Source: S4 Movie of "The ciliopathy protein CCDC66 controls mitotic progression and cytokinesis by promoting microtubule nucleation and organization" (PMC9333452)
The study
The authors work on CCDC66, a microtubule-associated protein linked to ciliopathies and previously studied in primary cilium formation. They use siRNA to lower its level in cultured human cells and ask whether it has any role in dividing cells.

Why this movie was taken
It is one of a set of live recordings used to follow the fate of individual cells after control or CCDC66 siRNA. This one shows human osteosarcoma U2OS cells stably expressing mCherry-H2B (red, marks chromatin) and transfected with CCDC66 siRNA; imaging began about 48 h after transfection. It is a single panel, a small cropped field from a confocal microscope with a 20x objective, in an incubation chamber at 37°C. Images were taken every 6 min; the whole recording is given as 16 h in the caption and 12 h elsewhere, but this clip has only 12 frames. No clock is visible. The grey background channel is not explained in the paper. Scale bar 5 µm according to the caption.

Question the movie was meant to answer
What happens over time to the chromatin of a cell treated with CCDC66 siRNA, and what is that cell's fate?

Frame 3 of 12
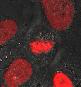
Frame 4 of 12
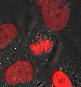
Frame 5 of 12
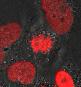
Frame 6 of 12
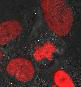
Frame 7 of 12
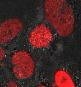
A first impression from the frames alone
Chromosomes gather into a band early, then lose that order without visible anaphase. Seen: a compact thick band in frame 3 becomes two-lobed (4), ragged (5), branched (6), broad and round (7), then a slanted oval (8-9), with no convincing separated sets. Known: a settled bipolar spindle normally tightens the band and then splits it. Inference: capture and gathering work in this cell but maintenance of alignment does not, so if CCDC66 loss is responsible, its role may lie more in spindle stability, pole integrity or attachment than in early congression. A rotating plate could mimic several of these shapes.

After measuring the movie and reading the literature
A chromosome band changes shape, then the cell divides
In one CCDC66-depleted cell the gathered chromosomes look banded, then round, then oval, perhaps because the plate turns relative to the camera; the cell goes on to split in two, and one control cell also goes from band to round just before it divides.

One thing cannot be tested here: without depth images or a spindle label, a turning plate and a plate that briefly falls apart cannot be told apart directly.

The first reader saw a chromosome band form early in a CCDC66-depleted cell, then lose its order with no visible anaphase, and suggested that CCDC66 keeps chromosomes aligned rather than gathers them.

The shapes are real in this one cell. Width over length is about 0.5 in frames 3-4, 0.74 in frame 5, 0.58 in frame 6, 0.88 in frame 7 and 0.66-0.69 in frames 8-9. The change is not one-way, though the mass never becomes as thin again as at frame 3. Duplication, drift and saturation do not account for it.

The fate is where the reading fails. Frames 3-9 hold a single mass: internal dips are at most 19%, against 61% for a clear anaphase elsewhere. But at frame 10, just outside the chosen window, two sister masses stand about 23 px apart, and they decondense. The cell divides.

The one control cell also goes from band (0.55) to round (0.86), and splits in the next frame. So the change is not specific to depletion; its frequency is untested.

A tilting plate is my best account (about 60%). The long axis is steady while the short one swings (r 0.04, 7 frames). In S7, the paper's example of a lost plate, the long axis instead shrinks as the short one grows (r -0.84, 18 frames); S8 lies between (-0.44). This comparison is post hoc and small. Frame 7 needs 27-57 degrees of tilt depending on the model; Fig 4A shows depleted cells mostly below 30 degrees, one near 40, so only the lower figure fits well. The ragged frame 6 also speaks against a rigid plate. Brief, reversible loss (about 23%) is not excluded.

The paper shows this cell in Fig 3A, second column, and the S4 caption calls it normal progression. It reports plate regression in other cells, wider plates and tilted spindles, and the authors told reviewers of unstable spindle orientation. Spindle rotation with delay, and alignment maintenance by a microtubule-associated protein, are described for other proteins.

One caution remains. Fig 3A marks anaphase onset at 30 min, but the movie shows one mass at 36 and 42 min, frames the figure omits, and two only at 48 min. Overlap in depth could hide earlier separation, and this is one cell. A role for CCDC66 in maintaining alignment is not tested by this movie.

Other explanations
1) Transient loss of alignment, then realignment and division: about 23%. For: lobed or ragged frames 4-6; never as thin again as frames 3-4; the paper's wider plates and weaker K-fibres. Against: steady long axis, no stray chromosomes seen. Not excluded.
2) Incomplete congression throughout, frame 3 a chance edge-on view of a prometaphase mass: about 10%. For: only 6 min after breakdown. Against: compact band in 2 frames (3-4).
3) Frame 7 is anaphase onset, with sisters overlapping in depth in frames 7-9: about 5% as the sole account. For: the authors print AO at 30 min on this frame; in 1 of 1 control cell the broad mass splits in the next frame. Against: frames 8-9 are narrower again, dips 10-13%, sisters seen only 18 min later.
4) Permanent plate loss or arrest: under 1%; the 1 cell divides.
5) Splicing, drift or display artefact: under 2%.

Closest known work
PMC9333452 (source, passages opened) is nearest: same cell shown and scored as dividing; plate regression and tilted spindles reported for other cells. What is left as new: only a caution on when anaphase is marked in this one cell.
PMC4619738 (BAG3-HSPB8, passages opened): live HeLa H2B cells with z-axis spindle rotation and rocking in about 53% of depleted cells and about 20% of controls, with delay. Differs: other gene, tubulin imaged, 1.5 min sampling.
PMC6362308 (RECQL4, passages opened): a microtubule-associated protein needed to maintain alignment, the class the first reader proposed. Differs: egg extract, plus HeLa with tubulin label.
PMC5603589 (Palladin, search abstract only): loss distorts spindle orientation and prolongs metaphase.
PMC5372006 (search abstract only): congression and maintenance of alignment are separable.

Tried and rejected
Internal gap showing early sister separation in frames 7-9: none beyond the texture of earlier frames, while the test finds 1 of 1 known anaphase. Integrated red as a DNA-amount check: it rises with projected area (34,639 to 52,788), so it cannot separate tilt from dispersal. My first reading that S7 keeps a constant long axis was wrong: it shrinks as the short axis grows (r -0.84). Face-on view at frame 7: not required; 27-57 degrees suffices. Duplicates, splices, drift: insufficient. The grey channel gives no reliable cell outline.

